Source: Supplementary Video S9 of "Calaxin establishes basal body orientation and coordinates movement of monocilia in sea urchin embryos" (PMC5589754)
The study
The authors examine embryos of the sea urchin Hemicentrotus pulcherrimus, whose ectodermal cells carry single cilia (monocilia), and ask what controls ciliary movement and the orientation of the structures at the ciliary base. They test the calcium sensor protein calaxin and, separately, chemicals that may affect ciliary motility.

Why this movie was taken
It appears to be the untreated comparison for a companion movie of an embryo in 100 µM GdCl3, a blocker of stretch-activated ion channels. The embryo is at 12 hours post fertilization, around the start of hatching; no treatment is named in the caption. Single panel, greyscale phase contrast, no fluorescent marker. Embryos were held between a slide and a coverslip about 58 µm apart. High-speed camera, 200 frames per second in the methods; the movie plays at 0.15X speed, so frames are probably about 5 ms apart (about 0.76 s in all), but no clock is printed. No scale bar; the embryonic axis is not marked.

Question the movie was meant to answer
How, if at all, do the cilia of a 12-hour embryo move without the drug?

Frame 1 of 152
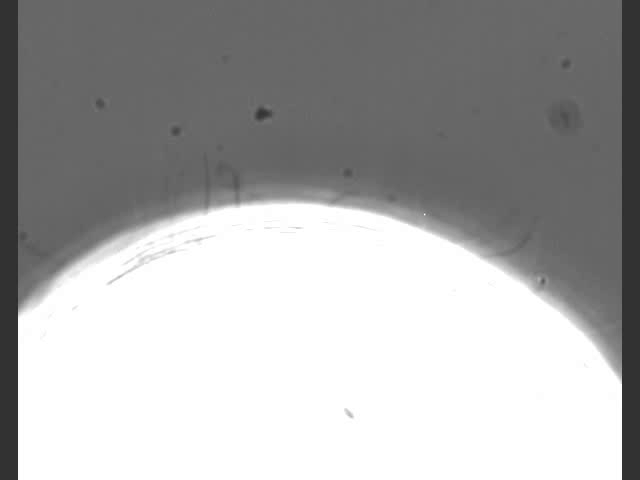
The embryo is a blastula-stage ball of ectodermal cells, most of which normally carry one motile cilium. In such cilia, a basal body anchors a 9+2 axoneme, and dynein arms slide neighbouring microtubule doublets to make bends. In sea urchin embryos generally, a fairly straight effective stroke alternates with a more curved recovery stroke, driving water past the epithelium and rotating the embryo around hatching. Calaxin, a calcium sensor, acts on outer-arm dynein and so can link calcium to the waveform. The companion embryo receives gadolinium, which blocks stretch-activated channels; this one apparently shows what the cilia do with those channels unblocked.

Here single, widely spaced cilia stand out from the ectoderm, which is itself too overexposed to show cells. One cilium is nearly straight and upright, its neighbour is hooked toward its tip, and another farther along the curved surface leans low in a shallow arc. These shapes would fit cilia caught at different beat phases, but a still image cannot separate beating from resting. No fertilization envelope is evident beyond the cilia, so the embryo has probably hatched. The dark streaks within the embryo's bright margin may be cilia lying across its surface, though that is a guess.

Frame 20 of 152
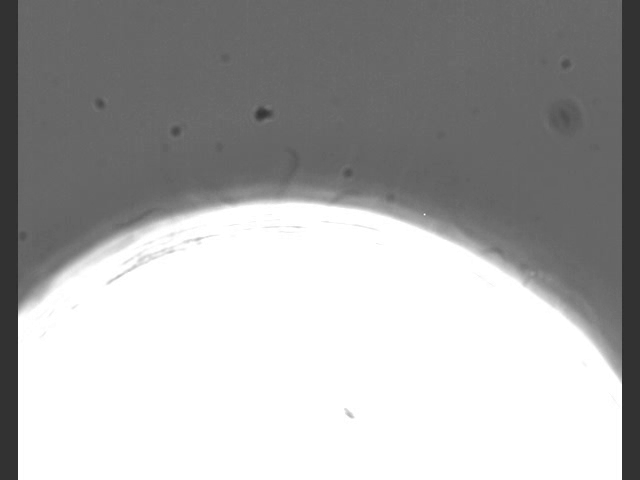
The cilia are beating, which settles the question left by the first frame. Within about 0.1 s (if frames are 5 ms apart), individual cilia pass between long, extended shapes and bent ones held close to the ectoderm. One on the embryo's shoulder stands obliquely at frame 3, swings from about the same base into a low arc with its tip trailing upward by 5, and is oblique again at 16–17. It reaches the low arc at 4–5 and again at 18, which makes about 14–15 beats per second.

That extended sweep probably is the effective stroke, driven by dynein sliding and directed toward the shoulder. A cilium farther down the shoulder makes it at 8–11, and one near the crest unhooks at 7–8, stands at 9–10 and tilts shoulderward at 11. Bent shapes near the surface probably belong to recovery. The cilia are not all in phase: on the opposite slope one straightens at 8–10 and stays raised until about 17.

The ectoderm only rocks slightly, probably because the coverslip restrains the embryo. The streaks inside its margin keep their shape and move with it, so my suggestion that they were cilia now looks unlikely, at least for beating ones.

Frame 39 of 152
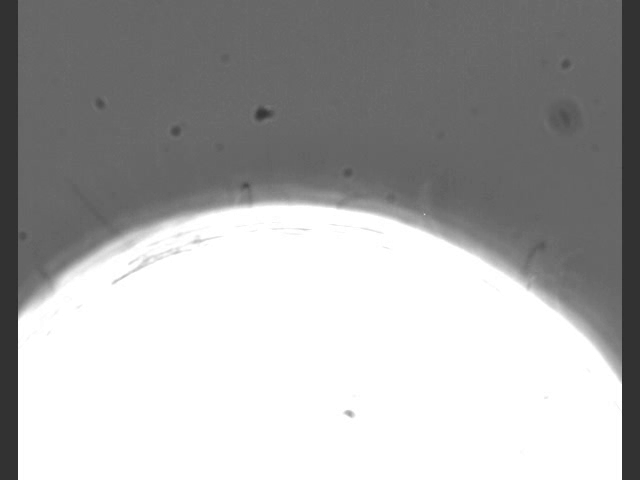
Dynein-driven beating continues, and one cilium near the crest shows how the shape changes in recovery. At frame 26 its base is upright while the rest folds sharply over toward the shoulder; by 29 it is rising with a curve, and by 33 it stands long and almost straight from what looks like the same base. That is about 35 ms if frames are 5 ms apart. The fold, with its tip left lying on the shoulder side, fits the start of recovery after a shoulderward effective stroke.

The stroke itself is quicker. A shoulder cilium goes from upright to a low arc at 30–32 and lies flat by 33, and one beyond the crest tilts from upright to shoulderward at 21–23.

Two shoulder cilia keep different rhythms. The upper one reaches its low arc at 18 and 32, about 14 beats per second; the lower one is extended at 23 and 39 and low at 25, roughly 12 beats per second. On the opposite slope, one hook has its tip toward the crest at 29–31 while a neighbour's hook at 38–39 points away from it, so these two probably stroke in different directions.

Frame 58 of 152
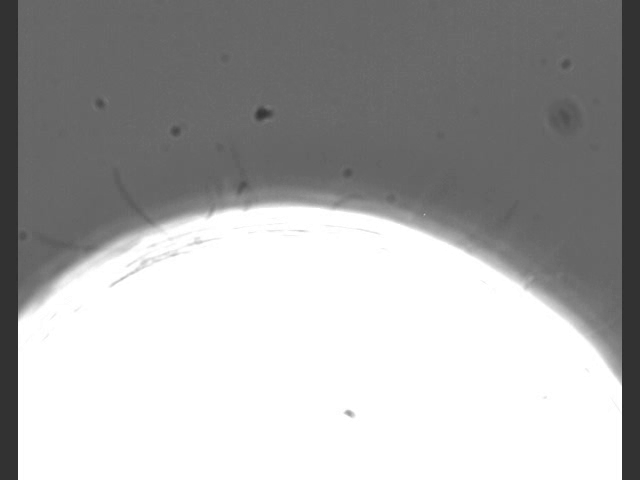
The ectoderm's cilia keep beating, with clear repetition. A crest cilium is hooked at frame 39, still folded at 42 and upright and straight by 45. It is hooked again by 55, echoing its neighbour's fold-to-straight sequence from frame 26. Those folds recur about 13–16 frames apart, or roughly 12–15 beats per second if frames are 5 ms apart.

The lower shoulder cilium passes from oblique to low yet still extended between 39 and 42 and again between 55 and 58, as its dyneins drive a fast effective stroke away from the crest. The upper one makes the same sweep at 43–46 and is oblique again by 58. The two run at different rates, so their timing relative to each other keeps changing.

At 45 a crest cilium is upright while its neighbour on the shoulder side is hooked; that neighbour stands by 49. The crestward member therefore leads here. One such lag hints at metachrony, but too few cilia are visible to confirm it. On the opposite slope a cilium goes from oblique to a low arc at 42–45 while leaning away from the crest, the mirror image of the shoulder sweep.

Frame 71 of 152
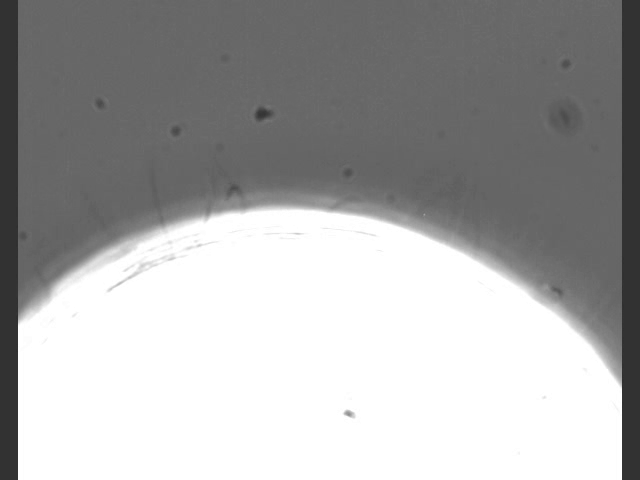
The cilia beat with a clear asymmetric stroke, and on the shoulder the order of shapes supports an effective stroke away from the crest. The upper shoulder cilium is oblique at 58, swings down from about the same base into an extended arc with its tip trailing upward by 60, and lies almost flat by 62. That is roughly 20 ms if frames are 5 ms apart. Two crest cilia recover as folded hooks. In one, the fold sits near the base at 58 and near the tip by 60, as expected when dynein-driven sliding propagates a bend along the axoneme. Both stand tall at 61–62, are lost from view by 65 and are hooked again by 69.

By 71 this pair resembles its arrangement at 58, about 15 beats per second. The shoulderward member now straightens first, whereas at 45–49 the crestward member did. The lower shoulder cilium was slightly ahead of the upper one at 58, but at 71 both stand raised together, and at 32–42 it was well behind. Such wandering phases argue against a fixed metachronal wave here; these cilia look like nearly independent oscillators.

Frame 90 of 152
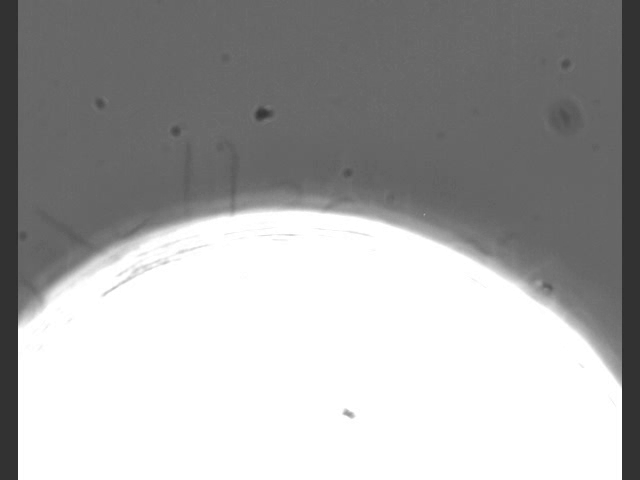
The cilia hold an asymmetric beat. The crest pair is folded at 71 and again at 84, matching its arrangement at 58, so its cycle repeats every 13–14 frames, about 15 beats per second at 5 ms per frame. Recovery is clear in the crestward member: its fold lies close to the ectoderm at 84 and 87, and by 90 the shaft is upright with only the tip hooked, as expected if dynein-driven sliding carries the bend outward. Shoulder cilia again lie extended in low arcs at 74 and 87.

The shoulderward member again straightens first, by 86. The cilium beyond the pair is upright at 81, exactly 12 frames after 69, or nearly 17 beats per second. It beats faster than the pair, so their offset shifts with every cycle rather than holding as a wave.

The ectoderm's surface streaks creep shoulderward, so restraint by the coverslip is incomplete. A shoulderward stroke alone should push the embryo the other way. On the opposite slope, however, one cilium swings from upright to a low arc away from the crest at 72–75 and again at 84–87, which could push this way, while its neighbour sweeps crestward at 76–78. Stroke direction is therefore mixed there.

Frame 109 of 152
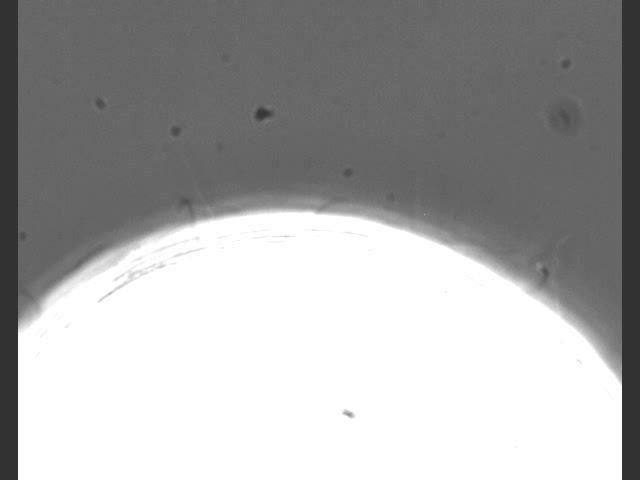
The ectoderm keeps beating with no sign of arrest, but its cilia do not share one rhythm. The shoulderward member of the crest pair is upright at frame 90, folded close to the surface at 97 and folded in nearly the same shape at 109, 12–13 frames later. Its neighbour folds most clearly at 99–100, about 15 ms after it if frames are 5 ms apart. A raised, curved cilium nearer the crest recurs at 91–92 and 103, about 17 beats per second.

On the shoulder, the upper cilium sweeps to a low arc by 102. The lower one is oblique at 104, low with its tip trailing upward by 107 and nearly flat by 109, about 15 frames after its previous sweep. Both support a shoulderward effective stroke, with water drag probably holding back the tip.

On the opposite slope, neighbours differ in direction. At 95 a tall loop has its tip bent toward the crest, whereas at 101 a nearby hook has its tip bent away, and a third cilium swings from raised to low away from the crest at 98–101. Stroke polarity is thus not yet uniform along this part of the ectoderm. The embryo's shoulderward creep continues to about 100 and then pauses.

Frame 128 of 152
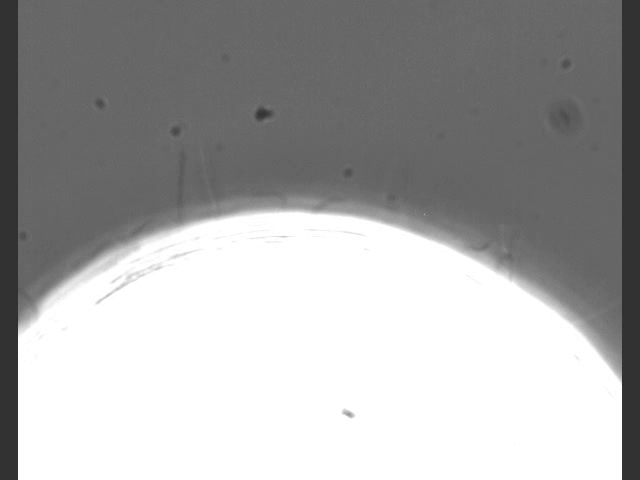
The cilia keep up their asymmetric beat, but one shoulder cilium skips its rhythm. The upper one stands nearly straight from 117 to 123, leaning only slowly, then swings into a low arc with its tip trailing upward by 125 and is nearly flat by 126. That arc comes about 21–23 frames after its last, against 13–15 before, so it paused raised for about 30 ms before the fast sweep. The lower shoulder cilium sweeps at 122–125, on time, so the pause belongs to one cilium and not the sheet. A crest cilium also recovers oddly, its outer part lying along the ectoderm toward the shoulder at 115–118 before it stands at 124–126.

The embryo makes a quick step toward the shoulder at about 116–120. Handling by flow or the coverslip might load these cilia, though the coincidence proves nothing.

On the opposite slope, two neighbouring cilia recover as hooks that face each other at 113–114, their tips pointing in opposite directions along the surface. Since a recovering cilium leaves its tip on the side it has just stroked toward, they probably have opposite effective strokes. In other sea urchin embryos the basal foot points along the stroke (PMC11393834), so their basal bodies may point in opposite directions too.

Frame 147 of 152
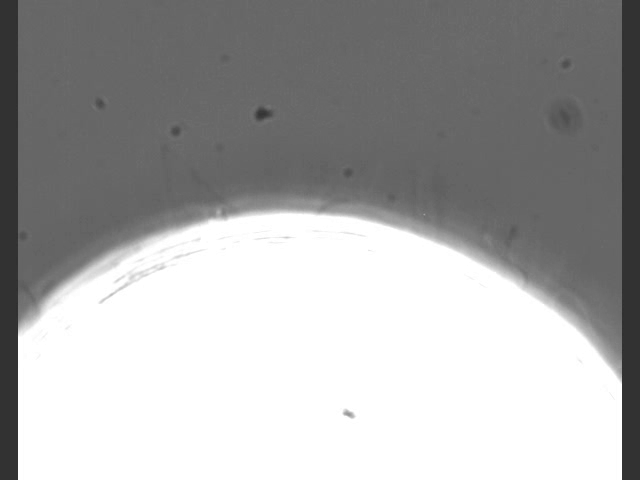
The ectoderm still beats, and the opposite slope shows whole strokes in both directions. One cilium there is folded close to the surface at 132–139, its tip bent toward the crest, then stands straight and oblique by 142 and sweeps crestward at 143–146, as expected when dynein-driven recovery is followed by an effective stroke. Its neighbour does the reverse: its hook points away from the crest at 129–130, and it straightens and passes away from the crest by 132. A third swings from upright at 137 to a low arc away from the crest by 139. Polarity on this slope is therefore mixed, while the resolved shoulder and crest cilia all stroke shoulderward.

The two shoulder cilia sweep together at 137–140, although they were well out of step in earlier cycles. The crest pair folds at 136–137 and stands again at 141–144. A raised crest cilium recurs 12–13 frames after 131, and both shoulder cilia about 15–16 frames after their last sweeps, so 12–16 beats per second fits here at 5 ms per frame.

The ectoderm's surface streaks now move back a little from the shoulder, reversing part of the earlier drift. The cause is not visible.

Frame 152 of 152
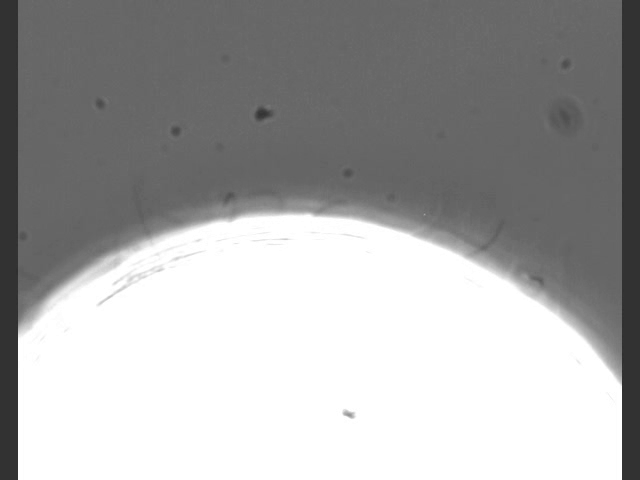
The ectoderm is still beating as the movie ends, and a cilium on the opposite slope repeats its fast effective stroke. It stands nearly upright at 150, leans away from the crest at 151 and by 152 has swung from about the same base into a low arc, its tip trailing upward. That takes about 10 ms at 5 ms per frame. Its neighbour farther down stays folded close to the surface from 148 to 152, so recovery, or a rest within it, is probably the slower phase.

Near the crest, a cilium is hooked from 149 to 152, early in recovery. On the shoulder, the upper cilium rises into view at 152, long and tilted slightly away from the crest, about 15 frames after it last stood raised, and probably ready for another shoulderward stroke. The streaks hardly move.

Without gadolinium, then, these cilia beat repeatedly and asymmetrically, with no visible general arrest, but they differ in rate and, on one slope, in stroke direction. This movie alone cannot show whether stretch-activated channels or calaxin sustain that beat.

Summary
The embryo's ectoderm carries long, single motile cilia that beat throughout the movie (about 0.76 s at 5 ms per frame). In such cilia, axonemal dyneins slide microtubule doublets to make bends and drive water over the epithelium. A crest cilium shows recovery at frames 26–33: it is folded, then curved, then straight, in about 35 ms. Shoulder cilia swing from oblique to low arcs with trailing tips, for example at 43–46, 58–60 and 137–140, in about 10–20 ms; this is probably the effective stroke. Each cilium keeps its own rate: about 17 beats per second for one near the crest through most of the movie, 14–15 for the crest pair and the upper shoulder cilium, and 12 for the lower shoulder cilium. One shoulder cilium pauses raised at 117–123 and misses its rhythm. Resolved crest and shoulder cilia stroke shoulderward, but on the opposite slope some stroke crestward and neighbours stroke away from the crest. The beat does not stop by 152. The embryo is restrained incompletely: its crest recedes and its surface shifts.

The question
Without the drug, the resolvable cilia beat repeatedly and asymmetrically, with a fast, extended effective stroke and a folded recovery stroke. The movie answers clearly that they move: frames 26–33 show unfolding, 58–84 show repetition, and 137–140 show the fast sweep. In the companion embryo in 100 µM GdCl3, by contrast, many cilia stand straight and keep nearly the same positions throughout, so the drug embryo lacks this beat. How the control cilia move is answered only partly, because the plane of view is single, few cilia are in focus and the timing is inferred. No general arrest is evident. One embryo of each kind cannot show that stretch-activated channels are the target, and neither movie tests calaxin.

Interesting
Neighbouring cilia on the opposite slope recover as hooks pointing in opposite directions, clearest at 113–114, and sweep in opposite directions at 137–146. Ciliary polarity may not yet be aligned at this age, or the strokes may be tilted out of the image plane. Confidence is high for the hooks and moderate for opposite effective strokes. In other sea urchin embryos the basal foot points along the stroke (PMC11393834), so electron microscopy of basal feet at 12 hours and later would test it.

The cilia do not hold a fixed phase. The crestward member of the crest pair straightens first at 45–49 and the other first at 72–74 and 86–90, and the two shoulder cilia drift from well out of step to in step. This argues against stable metachrony among them and suggests weak coupling, with fairly high confidence for these few cilia. Phase maps of many cilia in media of different viscosity would test it.

A low, curved filament just beyond the crest keeps nearly the same shape throughout, shifting with the ectoderm. It does not beat, but it may be an arrested or immature cilium, or stuck material. Labelling acetylated tubulin would help.

The surface shifts shoulderward between about 60 and 120 by roughly a third of a cilium's length, then slightly back. Cilia stroking away from the crest on the opposite slope could contribute, as could unseen cilia, chamber flow or the coverslip. The drift is clear; its cause is not. Tracer beads and unconfined embryos would test this.

